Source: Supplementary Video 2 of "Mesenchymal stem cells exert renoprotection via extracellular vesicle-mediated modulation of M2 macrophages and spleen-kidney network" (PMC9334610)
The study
The authors inject human ASCs intravenously into WKY rats given the antibody TF78, which induces glomerulonephritis, and follow where the cells and their membrane material go and how immune cells in spleen and kidney respond.

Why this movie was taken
To watch leukocytes in the living spleen. A female 3-week-old rat received TF78 and ASCs pre-labelled with the membrane dye DiD on day 0. On day 2, under anaesthesia, FITC anti-CD45 (leukocytes) and 70k rhodamine-dextran (blood vessels) were injected and the exteriorised spleen was imaged by two-photon microscopy. DiD marks ASCs or membrane material derived from them. The frames show green, blue and red-orange signals; the text does not say which display colour is which label (green is probably FITC-CD45, but this is unsure). Single panel with grid lines. Acquisition was 30 s per frame; the file has about 8 distinct images. No clock or scale bar is visible in the frames supplied; grid spacing is not stated.

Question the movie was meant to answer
How do DiD-positive leukocytes behave in the spleen over time, and where are they relative to the blood vessels?

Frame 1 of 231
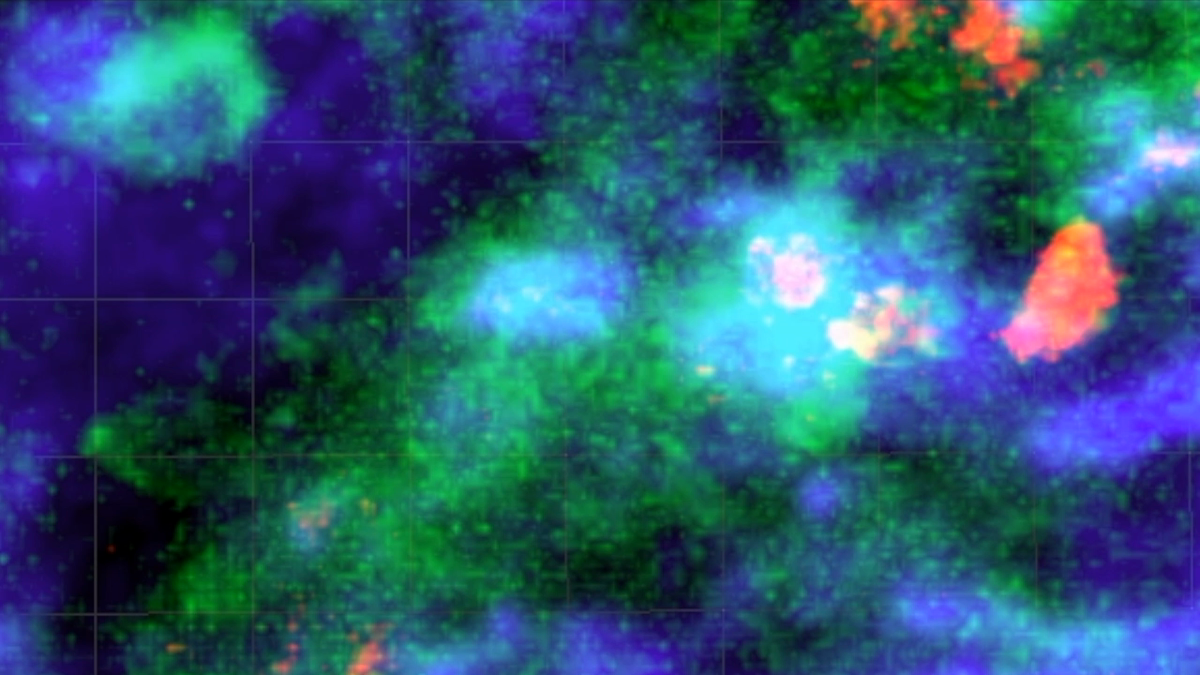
The spleen filters blood. In its red pulp, blood percolates through sinuses and cords lined with macrophages, which remove dying cells and debris while monocytes, neutrophils and lymphocytes pass through or lodge. Other work shows that most intravenously injected mesenchymal cells are trapped in the lung and die within days, so the spleen may receive their remnants more than intact cells. DiD sits in lipid membrane and can pass to leukocytes by phagocytosis, membrane nibbling or vesicle uptake. This recording asks whether cells carrying it stay put or move, and where they lie relative to vessels.

Two days after injection, ASC-derived membrane appears to be present already, concentrated in a few places, if the compact, grainy signal is DiD, as I assume. Near the centre, two DiD clusters, one a rounded core with smaller granules, overlap strong signal from what are probably CD45 and dextran. That fits a phagocyte holding ingested membrane, which may also have taken up dextran, though cells stacked in depth could look the same. A denser, smooth-edged DiD body nearby, beside probable vessel signal, could be a heavily loaded leukocyte or a surviving ASC. Elsewhere, a large rounded cell with a brighter rim fits surface CD45 and shows no obvious DiD, so loading is uneven. Movement cannot be judged yet.

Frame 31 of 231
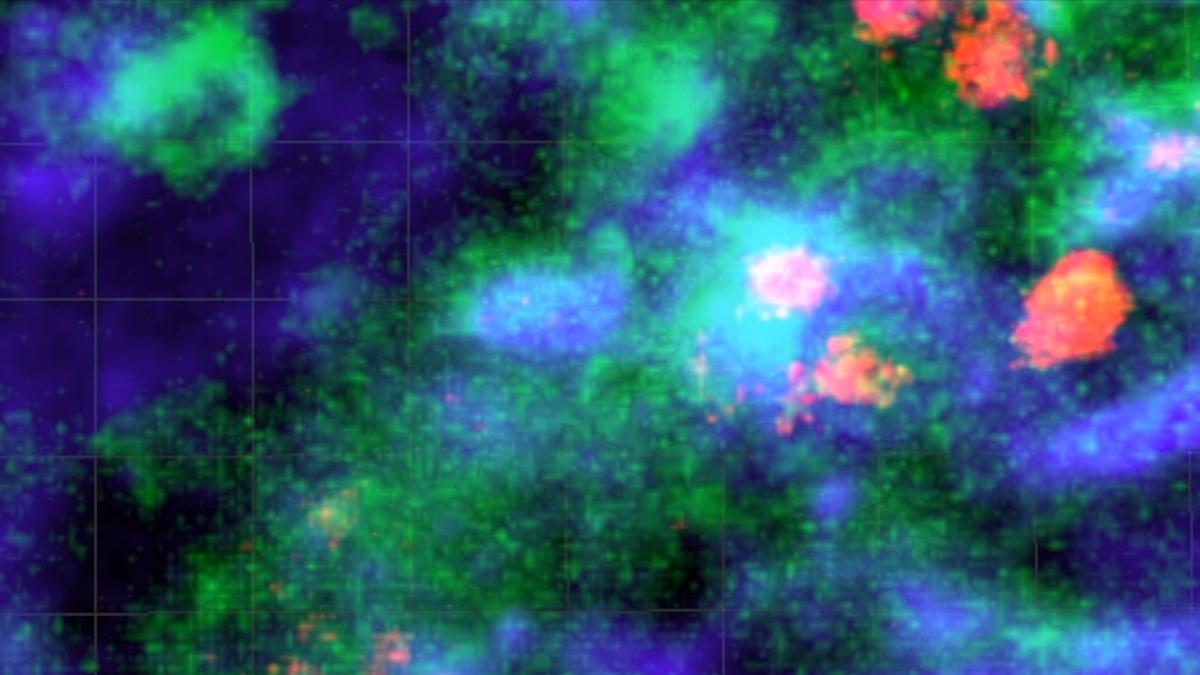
The DiD-bearing structures behave differently over what is probably a single 30 s acquisition step: one keeps its site, as a resident phagocyte or adherent leukocyte would, while its neighbour moves. In the central cluster, the core holds its position while the granules above it are no longer distinct, leaving a more compact mass. Phagosomes may be gathering or fusing, though a small change in depth could look similar.

Its neighbour has shifted by more than half its own length, away from the strong CD45 and dextran overlap, with granules now scattered along its near side. Because the two clusters move differently, they more likely belong to separate cells, or to separately moving compartments, than to one fixed phagosome group as I first suggested.

The dense DiD body has rounded up, still separated by a gap from the probable vessel beside it. Cortical contraction in a living cell could do this, and so could a cell turning or meeting the optical plane at a different level. Near the upper edge, DiD clusters shift further into view, and a probable CD45-bright, DiD-poor cell appears, so other leukocytes may be mobile too.

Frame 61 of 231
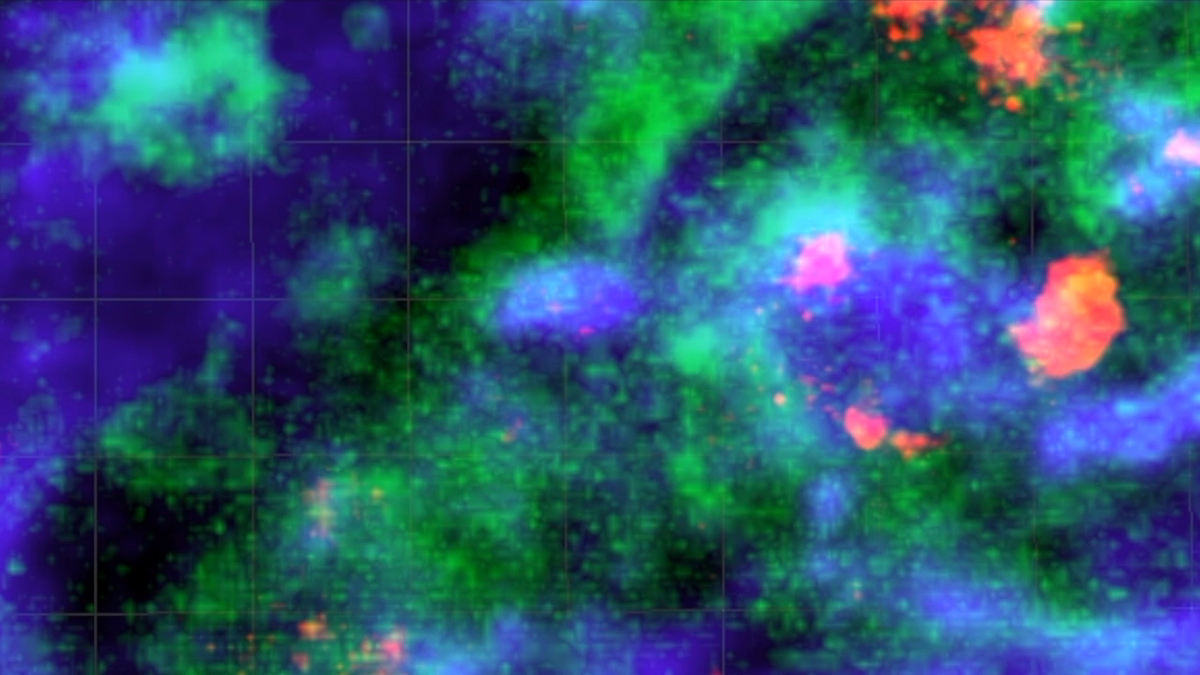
The DiD-bearing cells are rearranging around what is probably a dextran-filled space, probably a sinus, rather than leaving the area. The CD45 signal beneath the central core has fallen by about half while dextran remains, leaving a CD45 and dextran cap above it. The core's small shift is shared by the neighbouring dextran-rich patch, so the cell itself stays anchored. Its CD45 overlap has dropped by about a third, yet its dextran overlap is still strong. A separate leukocyte may have moved off or changed depth, while a phagocyte holding both DiD and dextran remains possible.

The neighbouring cluster has moved farther from the core and become a small dense body plus a flattened strip, with granules along the edge of the dextran-rich area. A phagocyte spreading along a sinus wall could look like this, as could shed fragments or a dextran-laden cell.

The dense DiD body has roughly halved the gap to its vessel and is now more angular, so its rounding was transient. A CD45-rich band now runs diagonally beside a darker channel, possibly leukocytes elongating along its margin.

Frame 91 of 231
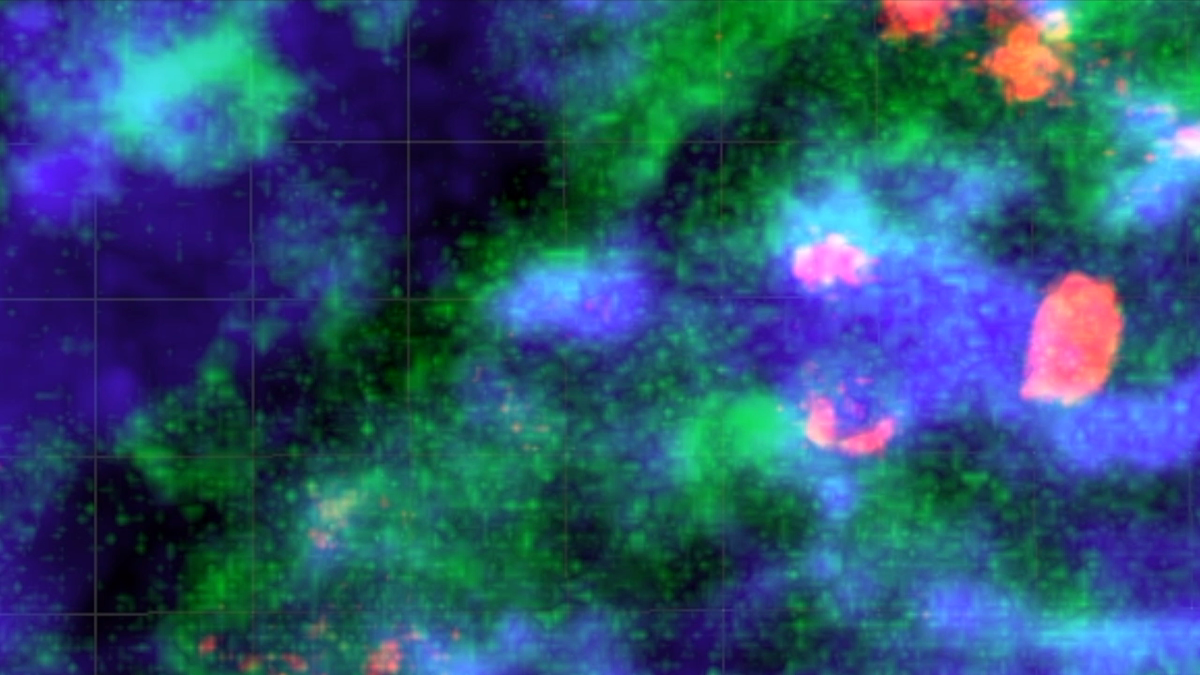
The DiD-bearing cells keep reshaping at the edge of the probable sinus without leaving it. The lower cluster has changed most: its dense body and flattened strip now form two arms of a cup, with the remaining granules mostly gathered inside instead of trailing along the dextran-rich edge. This coordinated change favours one cell over the shed fragments I suggested earlier. Its DiD-loaded compartments may be pushed around a nucleus or large vacuole, although a changed optical section through a curved cell could also produce a cup.

A CD45-rich, DiD-poor leukocyte now lies against the cup, having moved in or come into focus. Contact could allow membrane transfer, but no DiD is seen passing to it.

The central core stays anchored but broadens sideways, with its CD45 and dextran cap still in place. The dense DiD body has gone from angular to a smooth oval and has closed its remaining gap to the probable vessel, while its side also meets the dextran-rich area. It therefore changes shape reversibly as it moves, slowly advancing to the vessel; whether it touches the wall or only overlaps it in projection cannot be told.

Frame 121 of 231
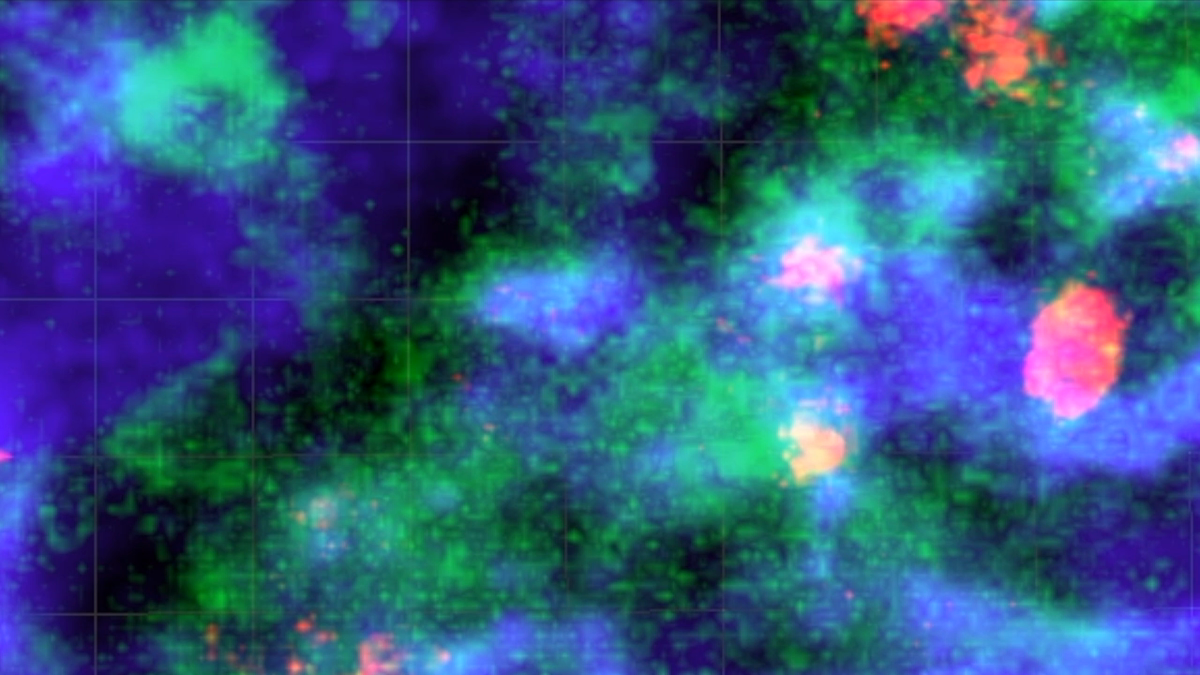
The lower DiD-bearing cell has drawn its cargo together: the two-armed cup is now one compact body, displaced toward the CD45-rich leukocyte that lay against it, with a few granules left above. DiD now overlaps CD45 much more strongly there. Ingested membrane may have gathered inside a CD45-positive phagocyte, or the two cells may be pressed together or stacked in depth; the overlap alone does not show transfer. Losing the cup this quickly weakens my idea of cargo wrapped around a nucleus or large vacuole, unless the cell turned or changed depth.

The central core remains beneath its CD45 and dextran cap, but its outline is ragged and small projections or granules extend from it. CD45-rich material now occupies part of the former dextran-rich space between core and lower cell, probably leukocytes shifting along the sinus margin. The diagonal CD45-rich band has thinned and broken up, as passing cells would. The dense DiD body stays perivascular, with a rougher edge.

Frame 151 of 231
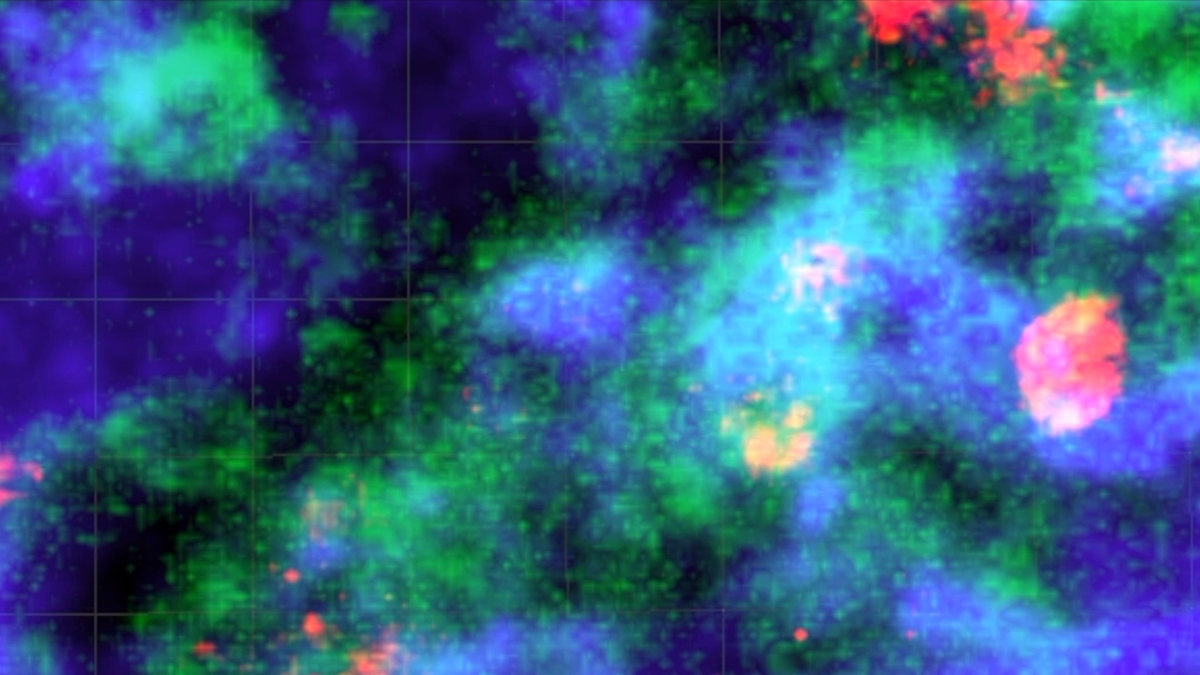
The two central DiD-bearing cells stay in the area while their cargo spreads out again, so the packing seen last time was reversible. The lower DiD mass has shifted by about half its length into the place held by the CD45-rich leukocyte, whose own signal has barely moved. DiD now lies deeper within that CD45-rich area instead of at its edge. Cargo may have been drawn into the interior of a CD45-positive phagocyte, or a loaded cell may have slid over or under its neighbour; the overlap cannot choose between them. The cargo has reopened into lobes around a DiD-poor centre, reviving the idea I had weakened, of compartments arranged around a nucleus or vacuole.

The upper core has loosened into a branched, patchy cluster without leaving its site, probably as phagosomes separate or the cell turns. Overlapping CD45 and dextran signal now fills the space between the two, so a leukocyte may have spread along the sinus margin, or plasma and cells may overlap in depth.

The dense DiD body is rounder, presents a larger profile and remains against its vessel. Another DiD-bearing body is entering at the tissue margin, beside a weakly CD45-positive cell that has drawn in its pointed process. Isolated small DiD bodies elsewhere are possibly debris or vesicles.

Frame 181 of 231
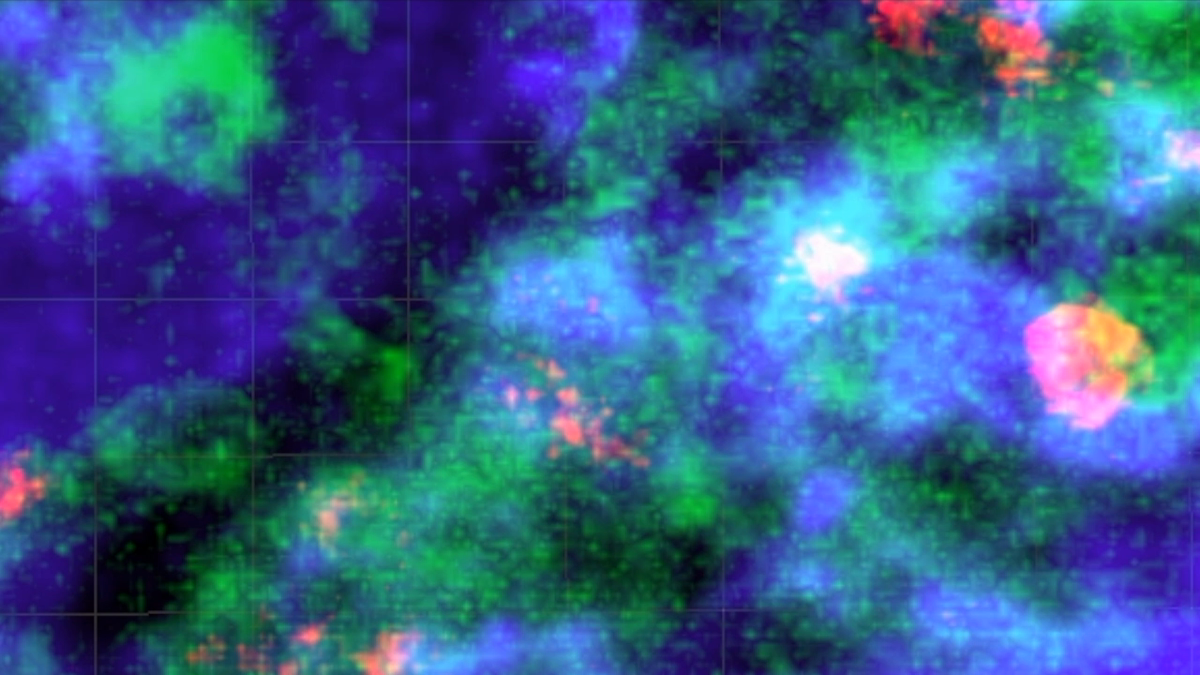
One DiD-bearing cell has left the imaged site, so not all of this cargo sits in resident cells. The lower central cell, with its lobed, CD45-overlapping DiD, is gone, while a spray of DiD granules has appeared farther from the core, below a dextran-rich patch. To be the same cell it would have had to move at least three times farther than in any earlier step. A few faint granules were already there and the new cluster overlaps CD45 less, so a second loaded cell coming into focus seems likelier.

The upper core stays anchored and its branched cargo has condensed again, consistent with reversible phagosome clustering. CD45 signal has fallen by roughly a third in the space below it while dextran has changed little, supporting leukocytes passing along or over a probable sinus. A curved dextran-rich structure has become much clearer near the tissue's upper edge, from more plasma filling a vessel or a change in depth.

The dense perivascular DiD body now overlaps CD45 more on one side, where a CD45-rich area abuts it, and a narrow DiD-poor cleft is opening across it: perhaps leukocyte contact, or overlap in depth. The DiD body at the tissue margin has come further into view. Some isolated specks have vanished or rearranged, so they are mobile or drifting.

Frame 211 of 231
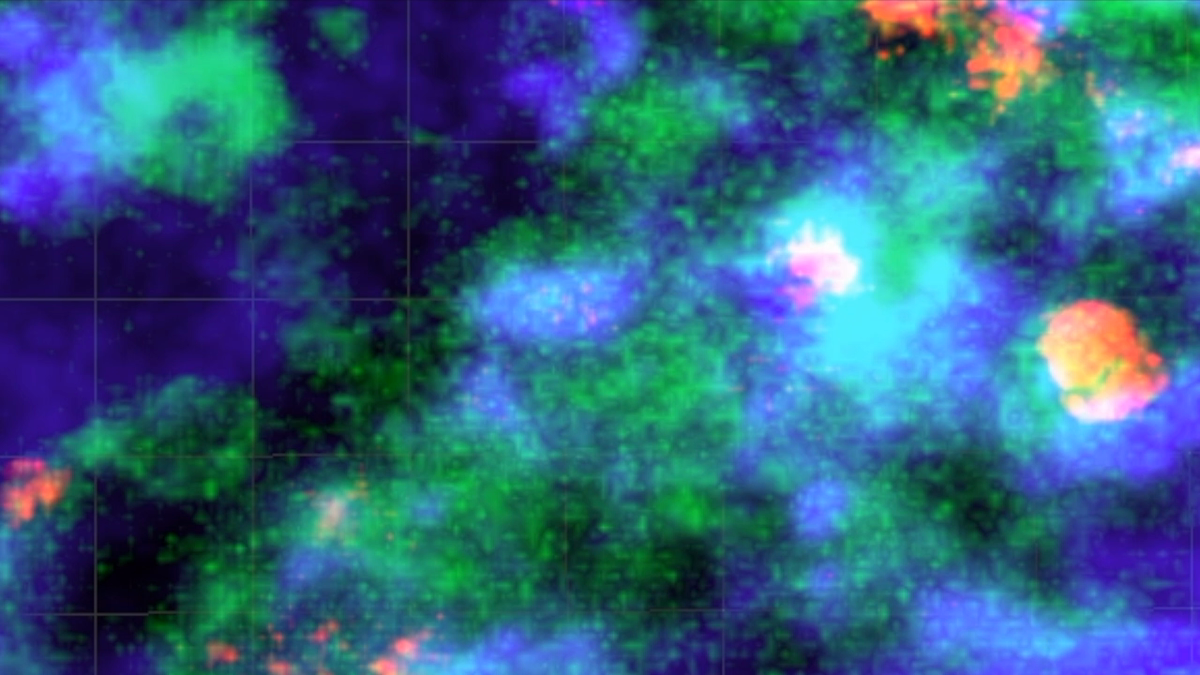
A second DiD cargo has left view: the spray of granules below the dextran-rich patch is gone, one sampled step after it became prominent. A loaded leukocyte passing through, or moving in depth, fits this better than a settled phagocyte, though loose vesicles carried by flow remain possible. The patch itself has narrowed back to an oblong and still holds a few faint DiD specks. CD45 has not increased overall around it, so leukocytes crowding along its margin need not explain the narrowing; a vessel emptying slightly or a change in depth could.

The central core again holds its site, with a frayed upper edge and a lower lobe that overlaps CD45 less. A broad, CD45-rich mass overlapping dextran now curves from above the core down the side facing the dense DiD body, so leukocytes seem to come and go around a persistent DiD-bearing cell.

The dense perivascular body has elongated slightly, and CD45 now overlaps most of it rather than mainly one side, while the adjoining CD45-rich area has faded. The DiD-poor cleft has lengthened and almost divides it into two unequal lobes. This could be an infolding, two apposed cells, or a leukocyte edge pressed into it. The upper DiD clusters also overlap CD45 more, so a shared depth shift could contribute. The DiD body at the tissue margin is now the most fully visible so far.

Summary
Some DiD-bearing cells, probably splenic phagocytes, hold their site while other cells and CD45 signal shift around them. I assume the compact, grainy signal is DiD and the diffuse one dextran. If each of the eight images is one 30 s step, the movie covers about 3.5 minutes.

The upper central DiD core kept its site throughout, loosening (about 2.5 min, frame 151) and condensing again, while CD45 signal around it came and went. The lower DiD cluster moved more than half its length in the first step, became a cup by 1.5 min, compacted beside CD45 signal at 2 min, reopened deeper within that signal at 2.5 min, and was gone by 3 min. If it is one cell, it travelled well beyond its own width.

The dense DiD body changed shape reversibly and closed the gap to its vessel by 1.5 min, advancing about half its own length in all. It then stayed against the vessel signal while a DiD-poor cleft opened across it (3–3.5 min). Tissue landmarks, including a large ring-like CD45 cell and an oblong dextran-rich patch, shifted by at most about a quarter of the dense body's length. Drift can therefore explain the core's small steps but not these larger movements.

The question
The movie answers partly. DiD-positive structures behave differently: the core is anchored (frames 1–211), the dense body reaches probable vessel signal and remains there (1–211), and the lower cluster moves and disappears (1–181). A second granular cargo is prominent only in frame 181. Another DiD body enters at the tissue margin in frame 121 and comes further into view by 211.

Several lie beside dextran-rich regions, but no vessel wall is marked, so inside and outside cannot be separated. DiD–CD45 overlap in the lower cluster rises sharply at 121 and 151, but DiD moved into CD45 signal that itself barely moved, so stacking in depth remains possible. If the channel assignment is swapped, the compact bodies could instead be dextran-laden phagocytes. Few time points and no scale prevent speed estimates.

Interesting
1. The lower cluster's DiD cargo went from scattered to cupped, compact and lobed within about 2.5 minutes. This could be phagosomes rearranging in a crawling phagocyte. Moderately sure of the change, unsure of the mechanism, because rotation could mimic it. Faster z-stacks with macrophage and lysosome markers would test this.

2. The dense DiD body is larger and more uniform than the granular clusters, and it rounds, becomes angular, elongates and finally shows a cleft. CD45 signal is higher over it than around it in every image, which favours a heavily loaded leukocyte, or one overlying it, over a surviving ASC. In mice, viable infused mesenchymal cells were not recovered from the spleen (PMC3458305). Low to moderate confidence; shape change alone does not prove viability. Staining for human nuclear antigen, rat CD45 and a viability marker would separate these.

3. An oblong dextran-rich structure stayed beside CD45-rich tissue, widened up to 181 and narrowed at 211, and contained faint, changing DiD specks throughout. It could be a phagocyte taking up plasma and ASC vesicles, or a small vessel carrying them. Low confidence. An endothelial marker, a second dextran injection and a DiD-only control would help.

